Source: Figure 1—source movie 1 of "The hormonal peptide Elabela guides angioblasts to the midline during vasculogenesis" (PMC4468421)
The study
The authors film angioblasts, the precursors of endothelial cells that build the first large blood vessels, in living zebrafish embryos, and test which signalling pathways affect their behaviour, using mutants, morpholino knockdown, inhibitors and cell transplantation.

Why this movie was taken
It is part of the basic description of angioblast behaviour in an embryo with no pathway knocked down or blocked. The embryo carries the transgene Tg(fli1a:EGFP)y1, which labels angioblasts (green), and was injected with H2B-mCherry mRNA, which labels all nuclei (purple). It is a confocal time-lapse of a live embryo mounted in agarose with tricaine and kept at 28.5°C; the matching figure panels are dorsal views. Single panel, 14 frames. No clock or scale bar is visible in the frames supplied, and the caption gives no frame interval or start and end times; the text places the related figure panels at roughly 12 to 15 hours post fertilization.

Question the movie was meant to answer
Where are the angioblasts in the embryo over time, and how, if at all, do their position and arrangement change?

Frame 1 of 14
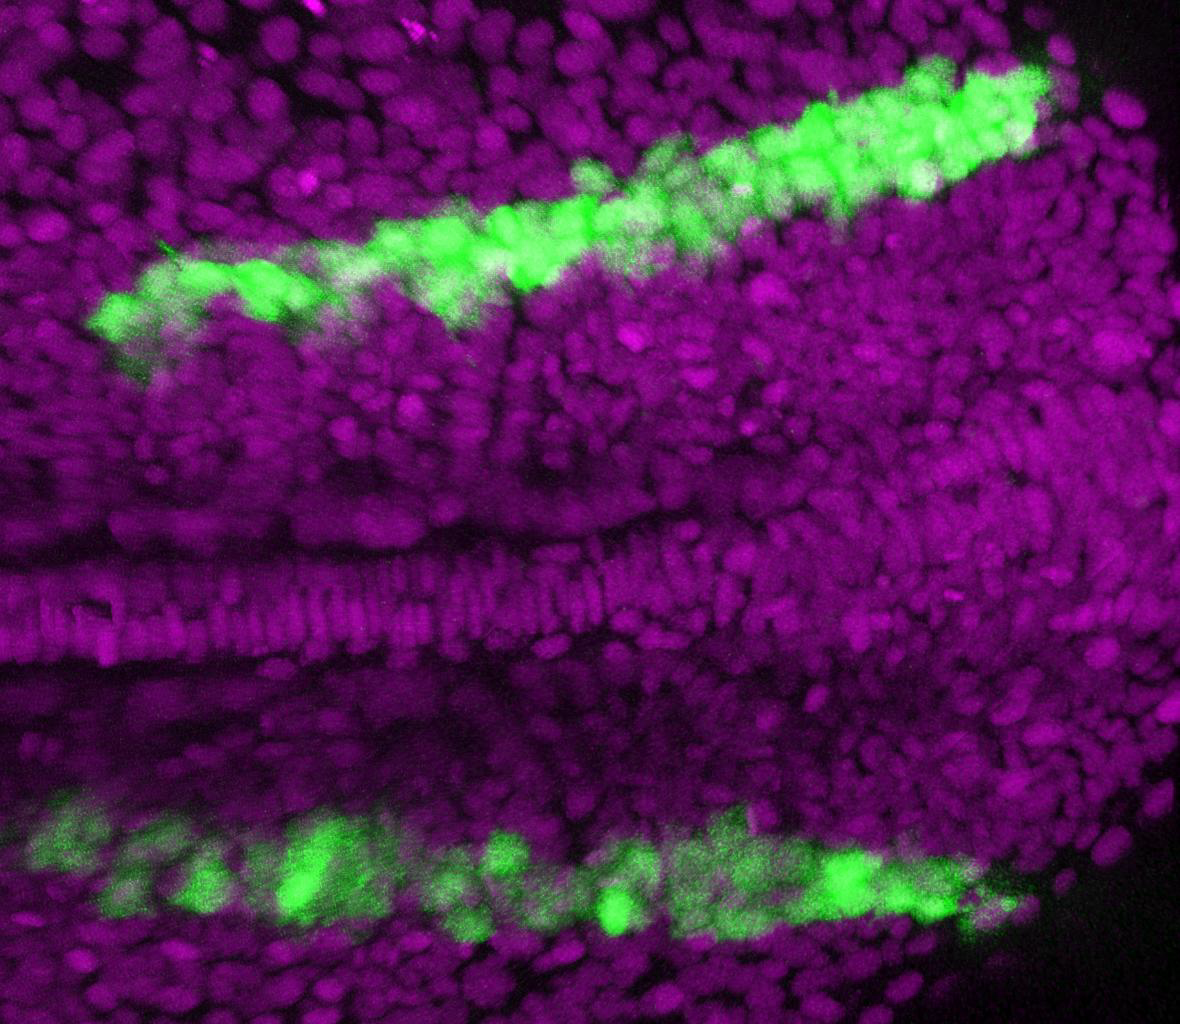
Angioblasts begin as two separate populations, one on each flank of the embryo in the lateral plate mesoderm. In zebrafish generally, they later migrate beneath the somites to the midline, where they gather between notochord and gut and assemble the dorsal aorta and cardinal vein. That journey depends on the angioblasts' own motility, on signals from neighbouring tissues, and on the general convergence of mesoderm as the body narrows. The movie can show whether and when the cells move inward; which signals guide them needs the perturbation experiments.

At this point the angioblasts are still lateral. fli1a:EGFP marks two long bands of rounded, tightly packed cells, with none at the midline. H2B-mCherry nuclei supply the landmarks: the notochord runs along the axis as a rod of flattened, stacked cells, and its order fades into the crowded, less organised tissue toward what is probably the tailbud. Broad tissue, mostly paraxial mesoderm, separates each band from the axis. One band lies closer to the notochord anteriorly than posteriorly, perhaps because anterior tissue has matured and converged further. The other is dimmer and patchier, which may reflect embryo tilt and imaging depth rather than fewer or less differentiated angioblasts.

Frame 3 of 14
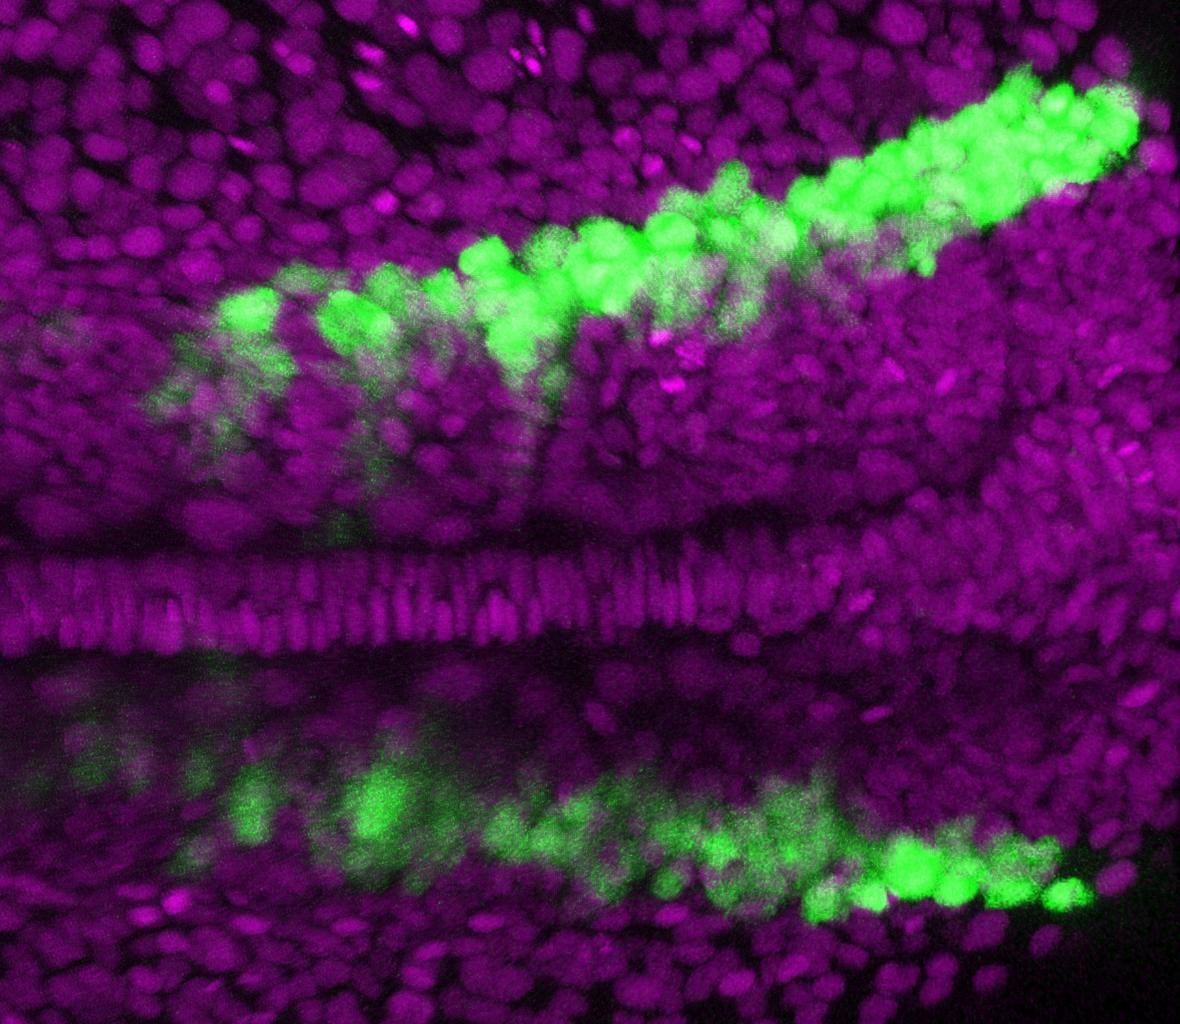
Angioblasts are now leaving the lateral bands for the midline, starting anteriorly. On the brighter flank, fli1a:EGFP cells spread from the inner edge in dim streams, the anterior ones reaching furthest, and a faint patch already lies beside the notochord. On the other flank, anterior cells thin out and shift inward, with a trace of signal near the notochord. The posterior bands remain compact, supporting the earlier guess that anterior tissue is further along.

The leading cells outpace those still in the band, so convergence of the whole mesoderm cannot be the only cause; active migration probably adds to it. The bands also sit somewhat closer to the axis, so both processes may contribute. The streams are probably dim because the cells are moving deeper, beneath the somites, rather than losing reporter. One stream lines up with an apparent somite boundary, possibly an easier path. The shared tailward shift of bands and neighbouring tissue reflects axis elongation or embryo drift, not angioblast migration.

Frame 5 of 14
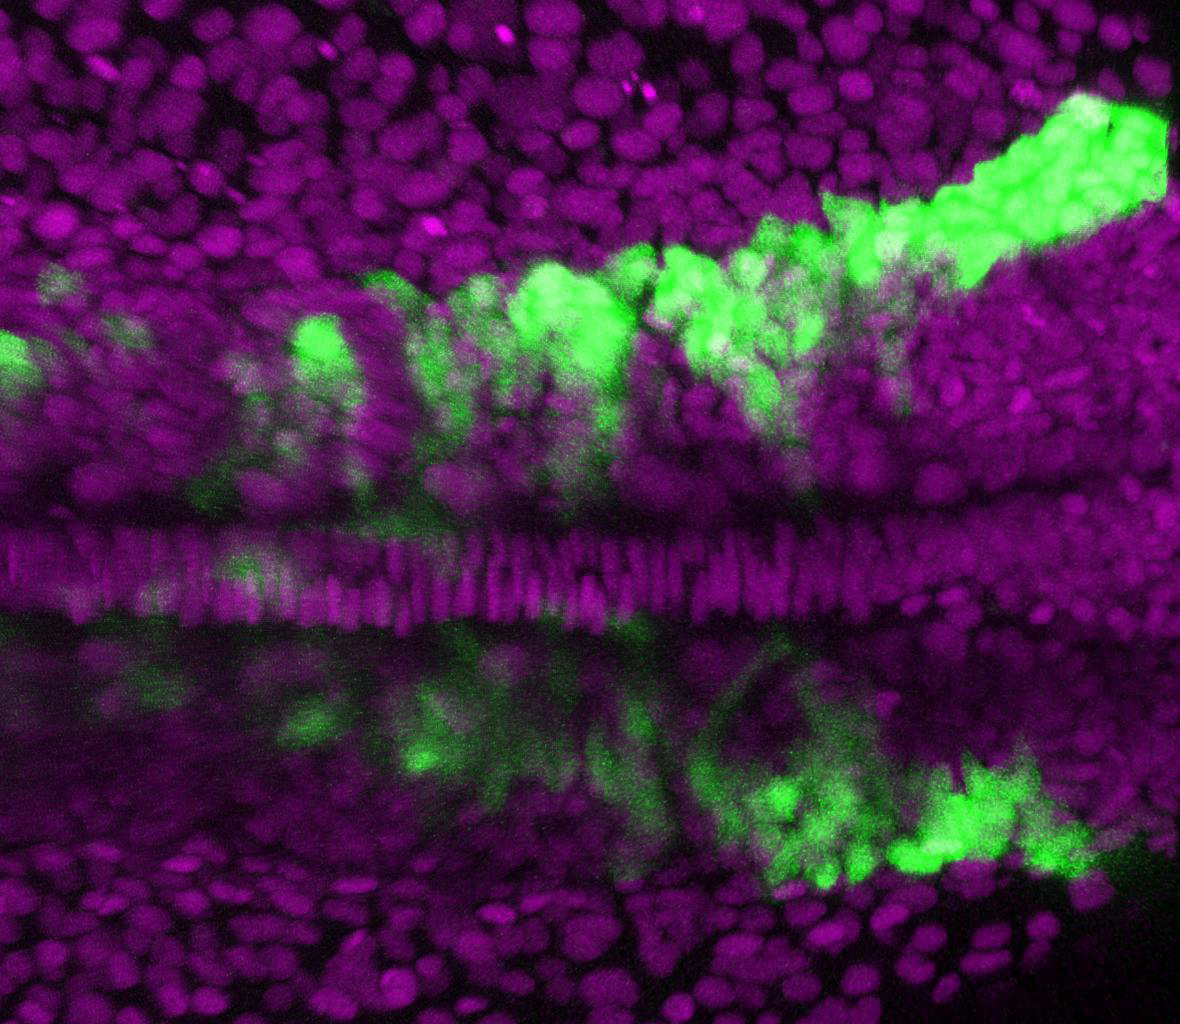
The first angioblasts have reached the midline, and the wave of departure is spreading tailward. Anteriorly, faint fli1a:EGFP appears across the notochord and then spreads along it. These cells probably lie beneath the notochord, where the dorsal aorta will form, because a dorsal view superimposes the two and the notochord's stacked nuclei remain undisturbed.

Further back on the brighter flank, angioblasts that were packed in the band at the last note now extend inward as tapering streams, one almost reaching the notochord and a shorter one behind it. The band they leave is breaking into clusters. The other flank also sends narrow, elongated processes or files of cells inward, so both sides take part. Only the tailward ends remain compact.

Several streams are roughly evenly spaced, strengthening the idea that somite boundaries channel them, though somite outlines are too indistinct to prove it. Neighbouring paraxial cells do not stream inward with them, which favours active migration over convergence alone.

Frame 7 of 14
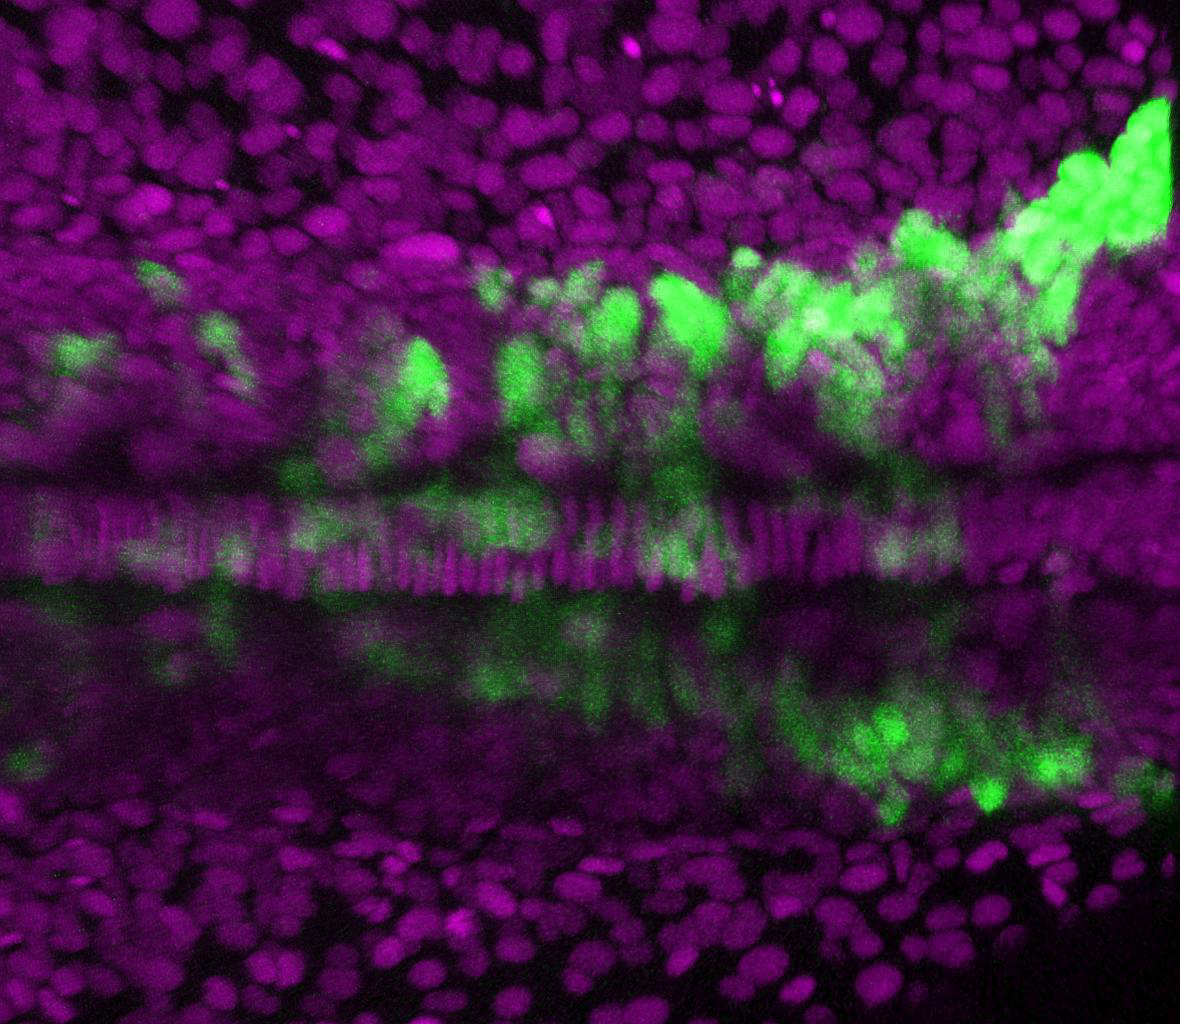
Angioblasts are now arriving at the midline at several axial levels, and the tailward wave of arrivals continues. The stream that had nearly reached the notochord on the brighter flank now leads to a separate patch of fli1a:EGFP across it, with another patch ahead of it. Anteriorly, the midline signal has lengthened into a broken line. The cells therefore appear to enter locally and fill the axis piecemeal, rather than all spreading back from an anterior entry point. Later arrivals or spreading along the axis could close the gaps.

The lateral source is loosening. On the brighter flank the inner edge of the compact block frays into a new stream, but the block's tailward shift is no more than that of the tissue around it, so it is being carried out of view by elongation or drift rather than emptying. On the other flank, the remaining clusters loosen, with slender parallel extensions toward the axis. A few bright anterior cells remain lateral, so departure is staggered even at one level. They may be stragglers or a later-migrating group; in zebrafish, the most lateral, later-migrating angioblasts preferentially become venous [PMC8863375], but their fate is not shown here.

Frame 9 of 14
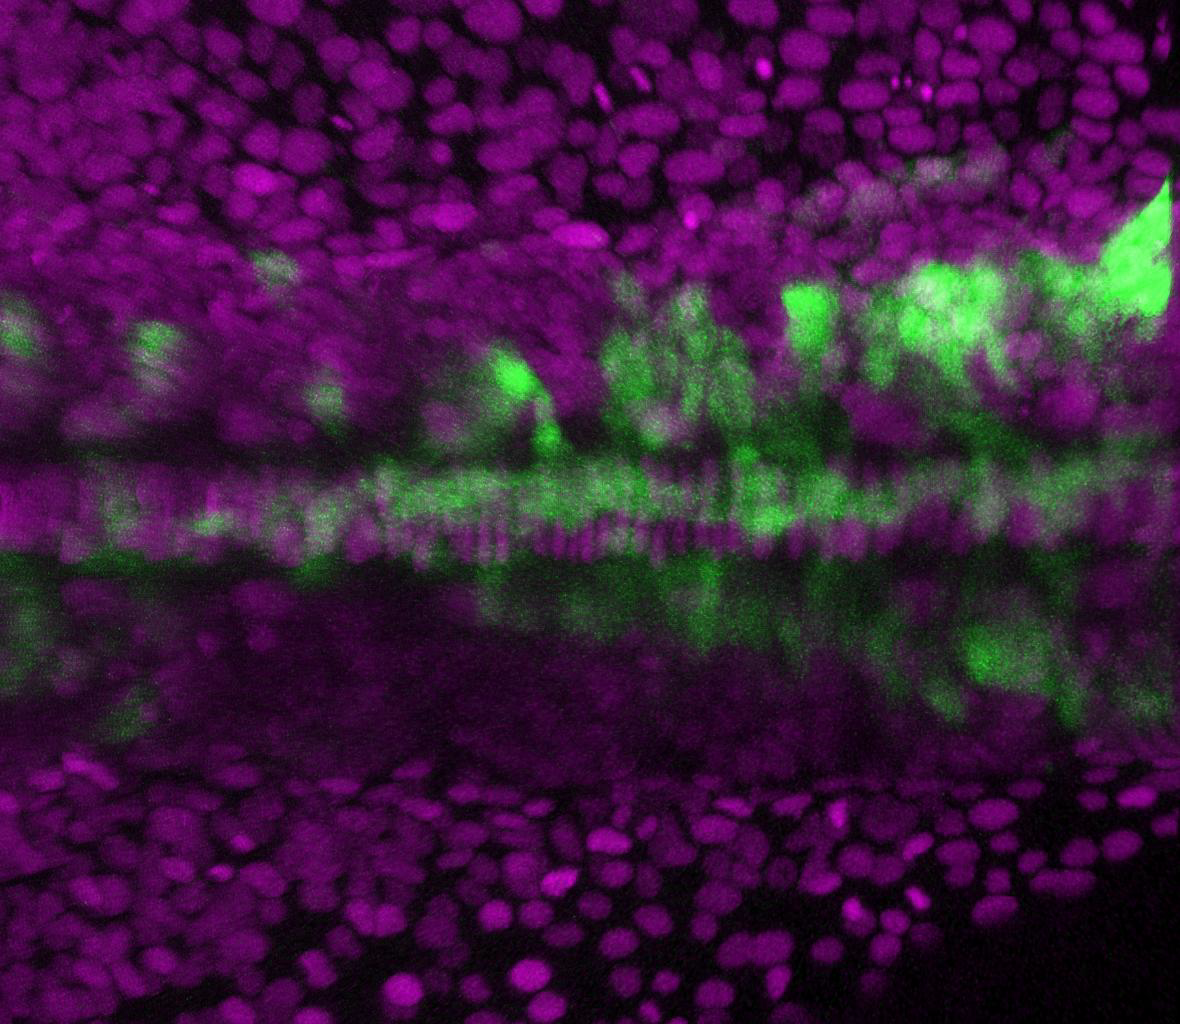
Angioblasts are joining up at the midline into a nearly continuous cord, a likely forerunner of the axial vessel. The separate fli1a:EGFP patches across the notochord now merge over much of its length, and signal reaches further tailward. Gaps close opposite fresh lateral streams, which favours local entry, though spreading along the axis could contribute. Whether neighbouring cells have formed junctions, or a lumen, cannot be judged.

Lateral cells keep feeding the cord. On the brighter flank, an isolated cell ahead of the main group (or possibly two in contact) has more than halved its distance to the notochord since the last note while keeping its axial place among the neighbouring tissue: direct evidence that an angioblast moves inward through tissue that does not follow it. Behind it, a bright anterior straggler that was compact now appears drawn out toward the notochord through a thin link to a small lobe, either one elongated cell or two in file. The opposite posterior cluster has moved inward and loosened. The tailward block has loosened at its inner edge and is drifting out of view.

Outside the brighter band, a row of rounded cells that was barely detectable at the last note has brightened. They may be switching on the reporter or rising into focus; their identity is unclear.

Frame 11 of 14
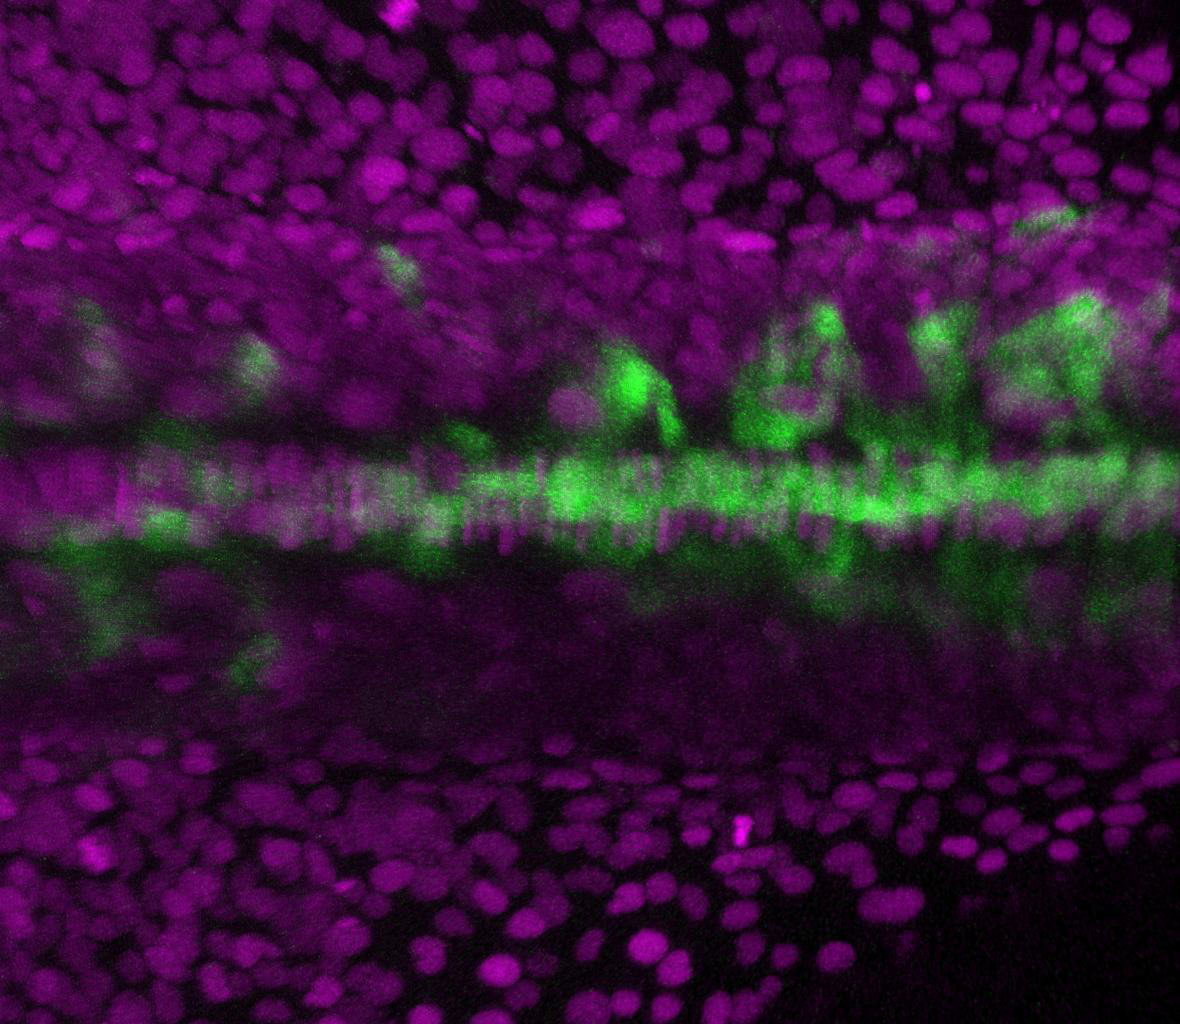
Angioblasts are consolidating the midline cord as the lateral pools drain into it. Posteriorly, where fli1a:EGFP was weak across the notochord at the last note, the signal is now strong and nearly continuous to the tailward limit of view. New cells entering from the sides probably account for much of this. The isolated cell followed on the brighter flank extended a taper to the notochord's edge at frame 10 and now lies against the cord, completing its entry. Further back, a formerly compact cell or small group has stretched into a taper toward the cord, and the cluster behind it has loosened. On the other flank, the signal has moved closer to the axis, including its last posterior cluster.

Streams curve around or pass between repeated clumps of unlabelled nuclei beside the notochord, probably lower parts of the somites. This supports somites shaping the routes, without showing that they guide the cells. The notochord's nuclei slide tailward past the cord, which instead roughly keeps pace with the tissue beside it, so the cord is not fixed to the notochord, as expected if it lies beneath.

Entry remains uneven. The elongated straggler has hardly advanced beyond tissue drift. Toward the head, at levels that drift has only recently brought into view, the midline is patchier and scattered cells remain lateral on both flanks. The outer signal is now a thin strip drifting with its surroundings; its identity remains unclear.

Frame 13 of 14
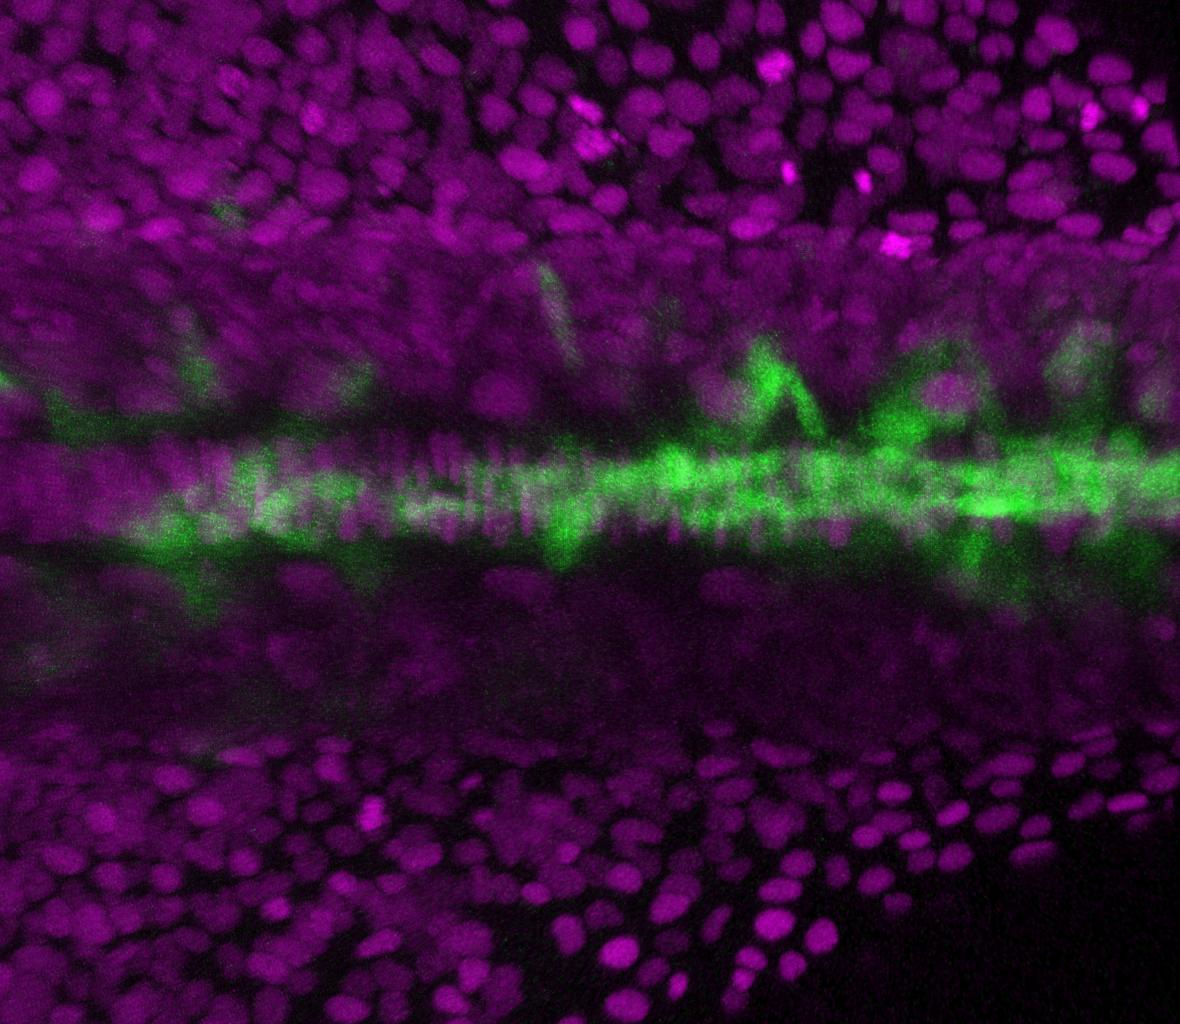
Angioblasts are still filling the cord toward the head, where it is sparsest. There, fli1a:EGFP across the notochord has changed from scattered patches to a broader, brighter stretch, while lateral signal on both flanks is fainter or closer to the axis. Late entry from the side is directly visible: on the dimmer flank, an isolated cell that was compact and lateral at the last note stretched across to the cord as a thin, curved process at frame 12, and now remains only as a short stub at the cord's edge, so its body has probably pulled inward. It joins beside the patchy stretch that still separates the anterior group from the denser cord behind. Tailward drift brought these anterior levels into view late and their first arrivals were not followed from the start, so they do not show whether the head-to-tail order extends this far. Fewer cells flank them, which may be why their cord is thinner.

On the brighter flank, a short cell far from the axis has stretched into a slender spindle, its inner end reaching toward the notochord, as expected of a polarised migrating cell. The long-lagging straggler now has a narrower body, with signal reaching the cord on one side and its thin link on the other. Just posterior to it, outer signal fades around an unlabelled clump while the inner base stays joined to the cord, suggesting drainage, though some dimming may reflect depth.

